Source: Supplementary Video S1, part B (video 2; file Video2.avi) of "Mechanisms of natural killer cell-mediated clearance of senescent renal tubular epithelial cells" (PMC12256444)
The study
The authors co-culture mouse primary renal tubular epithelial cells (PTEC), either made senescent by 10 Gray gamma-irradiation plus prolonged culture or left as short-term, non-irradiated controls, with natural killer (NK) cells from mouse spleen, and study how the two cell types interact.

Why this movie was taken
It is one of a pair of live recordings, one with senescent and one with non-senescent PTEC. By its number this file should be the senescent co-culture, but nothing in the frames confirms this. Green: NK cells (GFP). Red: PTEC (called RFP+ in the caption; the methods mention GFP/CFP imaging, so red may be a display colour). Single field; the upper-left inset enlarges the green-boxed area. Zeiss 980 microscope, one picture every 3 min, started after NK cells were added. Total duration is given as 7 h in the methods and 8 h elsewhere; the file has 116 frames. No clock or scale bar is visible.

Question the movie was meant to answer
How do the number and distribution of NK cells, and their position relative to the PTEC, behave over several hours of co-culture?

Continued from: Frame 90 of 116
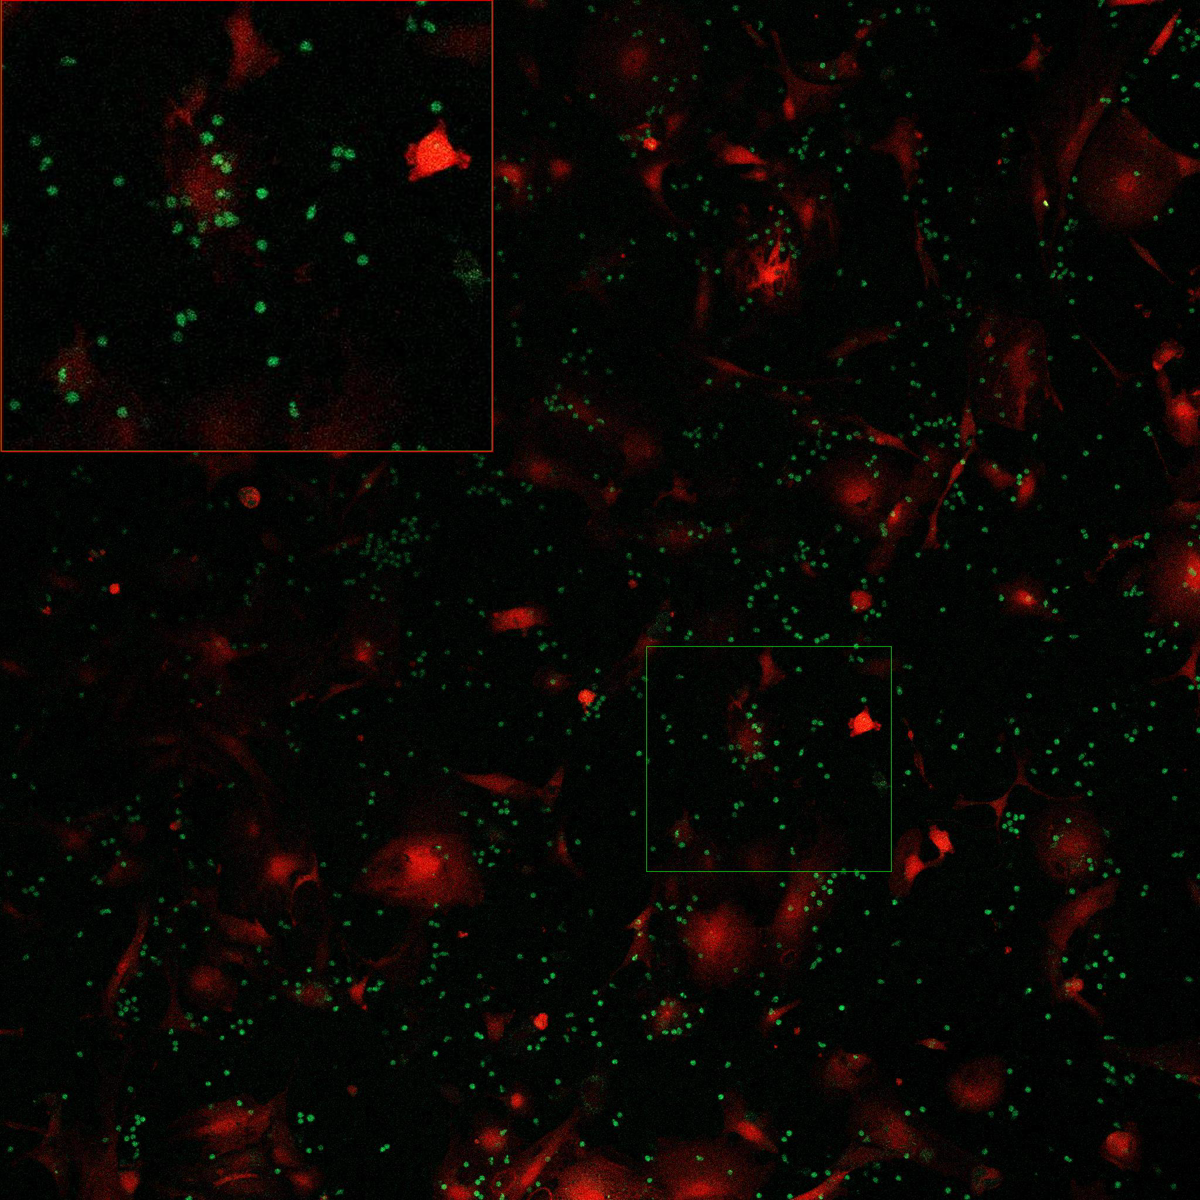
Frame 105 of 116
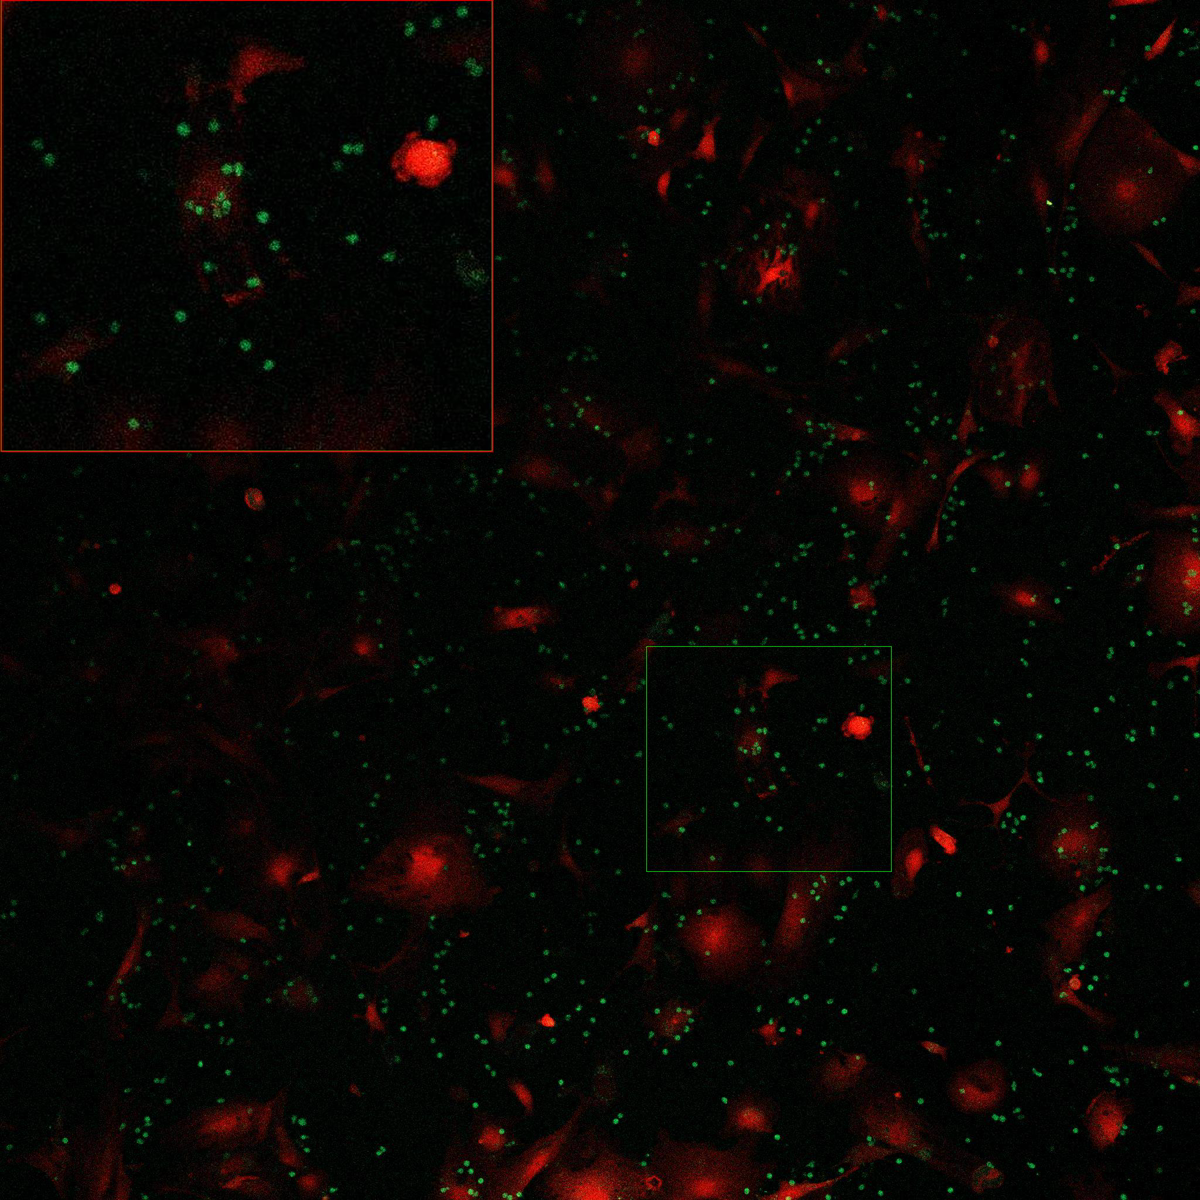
NK cells keep contact with the main clustered PTEC while its body shortens, and some stay behind rather than following it. Over 45 min that PTEC draws into a compact patch with several NK cells packed over its centre. Faint RFP-positive strands now lie below it, with a few NK cells among them. The strands are probably retraction fibres or thin residual cytoplasm, though shed fragments would mean injury. It has contracted and recovered before, so this alone does not show killing. The two collapsed PTEC outside this area remain small, bright bodies, and one still has several NK cells nearby.

The bright PTEC first stretches sideways, then rounds up late into a ball ringed by blebs, pointing to strong cortical contraction and weakened anchorage. One NK cell stays just above it without resolved contact, and its strong signal argues against membrane rupture so far. The small star-shaped PTEC lengthens into a spindle despite an NK cell at its edge.

Visible NK number falls by nearly a fifth. The large NK group away from bright PTEC loosens, dims and loses about half its cells. Focus dims the late frames and may hide some, but the enlarged area, where NK cells stay bright, also empties, so most of the loss is probably real.

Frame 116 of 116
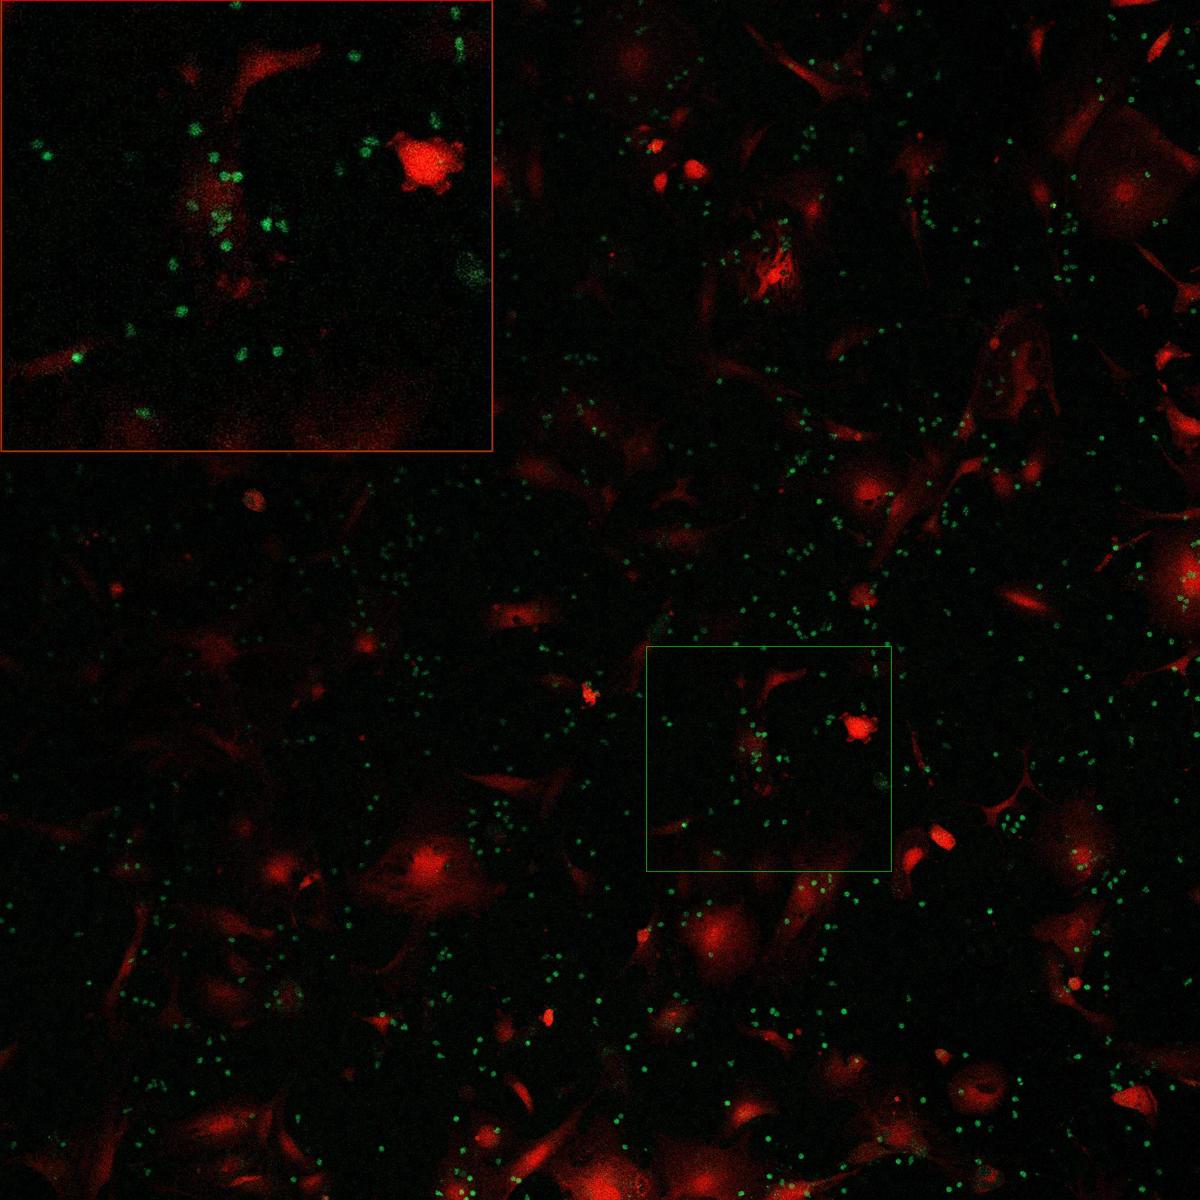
The NK cells end the movie still holding the main clustered PTEC without visibly destroying it. Over 33 min several keep shuffling over its centre, while cells that had lagged among the strands below move up to its flank, so retention and movement continue together. The strands gather into a small patch that does not clearly rejoin the body; it could be residual cytoplasm pulling in or a shed fragment.

The bright PTEC turns from a blebbed ball into an angular cell with short projections, so its latest rounding was partly reversed. A pair of NK cells approaches one projection late, without resolved contact. Elsewhere a spindle PTEC rounds up in the last few minutes with no obvious NK crowd, whereas the small PTEC above the main cluster spreads further. Outside the enlarged area, the lobed ball becomes irregular, with a loose fragment beside it, and the second collapsed PTEC stays condensed. Neither has re-spread, so death after NK contact is likely but not proven.

Visible NK cells fall by another eighth, and many of those left look smaller and less round, about a third of them elongated. With slower movement, that fits lymphocytes in poor condition better than active crawlers. Overall a minority form lasting groups on certain PTEC, and whether senescence drives this retention cannot be judged from this field alone.

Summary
NK cells find targets by touching and probing them, and kill only when activating signals win. Here about 1,600 began scattered, mostly round, and gathered locally from about 24 min (frame 9). Early groups formed and dispersed; by 111 min (frame 38) NK cells were clumped along some PTEC and on apparently bare substrate. From about 153 min (frame 52) one faint PTEC held a dozen or more, and about nine were there at the end (345 min), changing places as it contracted, shifted about a dozen NK diameters, re-spread and contracted again. Other PTEC, including the bright one, repeatedly rounded, blebbed and re-extended. Two PTEC outside the enlarged area did not recover: touched by NK cells, they collapsed (frames 44–75) into small, lobed, bright bodies that never re-spread. Signal loss or rupture was not seen, but these two probably died.

Visible NK cells became steadily fewer, about 1,600 to 660 across the field and 94 to 29 in the enlarged area. At 3 min per frame, the file covers 5.75 h, not 7–8 h.

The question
Partly answered. NK distribution changes from a near-random scatter (frame 1) to patchy groups (by frame 38), which persist as the population thins. Position becomes selective: NK density over PTEC rises from about 0.75 to 1.4 times the field average by frame 38 and stays there. Number falls throughout, fastest after frame 75. Dimming alone would hide few cells, and many stay bright in the enlarged area, so most of the loss is probably real. The survivors become smaller, less round and less mobile, so NK death is likely; splenic NK cells depend on IL-15 [PMC5673064], but whether cytokine was present here is unknown to me. Detachment or departure could also contribute.

In the paired recording the PTEC form a nearly continuous layer, and NK cells almost vanish from its enlarged area within 90 min. The sparse, flat PTEC here fit the senescent culture, but neither file is labelled, and PTEC density differs too much to credit senescence for the longer NK stay.

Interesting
1. PTEC contraction has two outcomes. Several PTEC contract and re-spread, with or without NK crowding (frames 63–75), as actomyosin cycles or sublethal injury would allow. Two collapse for good: one draws in within about 15 min with NK cells already along its edge (frames 47–52). I am confident of the shapes, moderately confident of death, unsure that NK cells caused it. Test: PTEC without NK cells, Rho-kinase inhibition, perforin-deficient NK cells, and calcium and caspase reporters.

2. Certain PTEC keep NK cells for hours. The main clustered PTEC, one of the collapsed cells, and a third PTEC that stayed spread with about a dozen NK cells (frames 38–90) did so, and one NK cell stayed at the edge of the bright PTEC for about 90 min (frames 47–77). They could display more NKG2D ligand, which in other work makes senescent fibroblasts killable by NK cells [PMC4789586], or more adhesion molecules, or NK cells could stick to each other. Retention is fairly certain, mechanism a guess. Test: stain ligands and senescence markers after imaging, block NKG2D or LFA-1, and track individual cells.

3. Dim, granular bodies in the GFP channel stay almost fixed, one at the edge of the enlarged area and others around the dark nuclei of faint PTEC (frames 38–116). Similar granules occur in the paired recording. These might be autofluorescent lipofuscin, a senescence feature, or NK debris taken up by PTEC. Low confidence. Test: spectral imaging without NK cells and Sudan Black B staining.

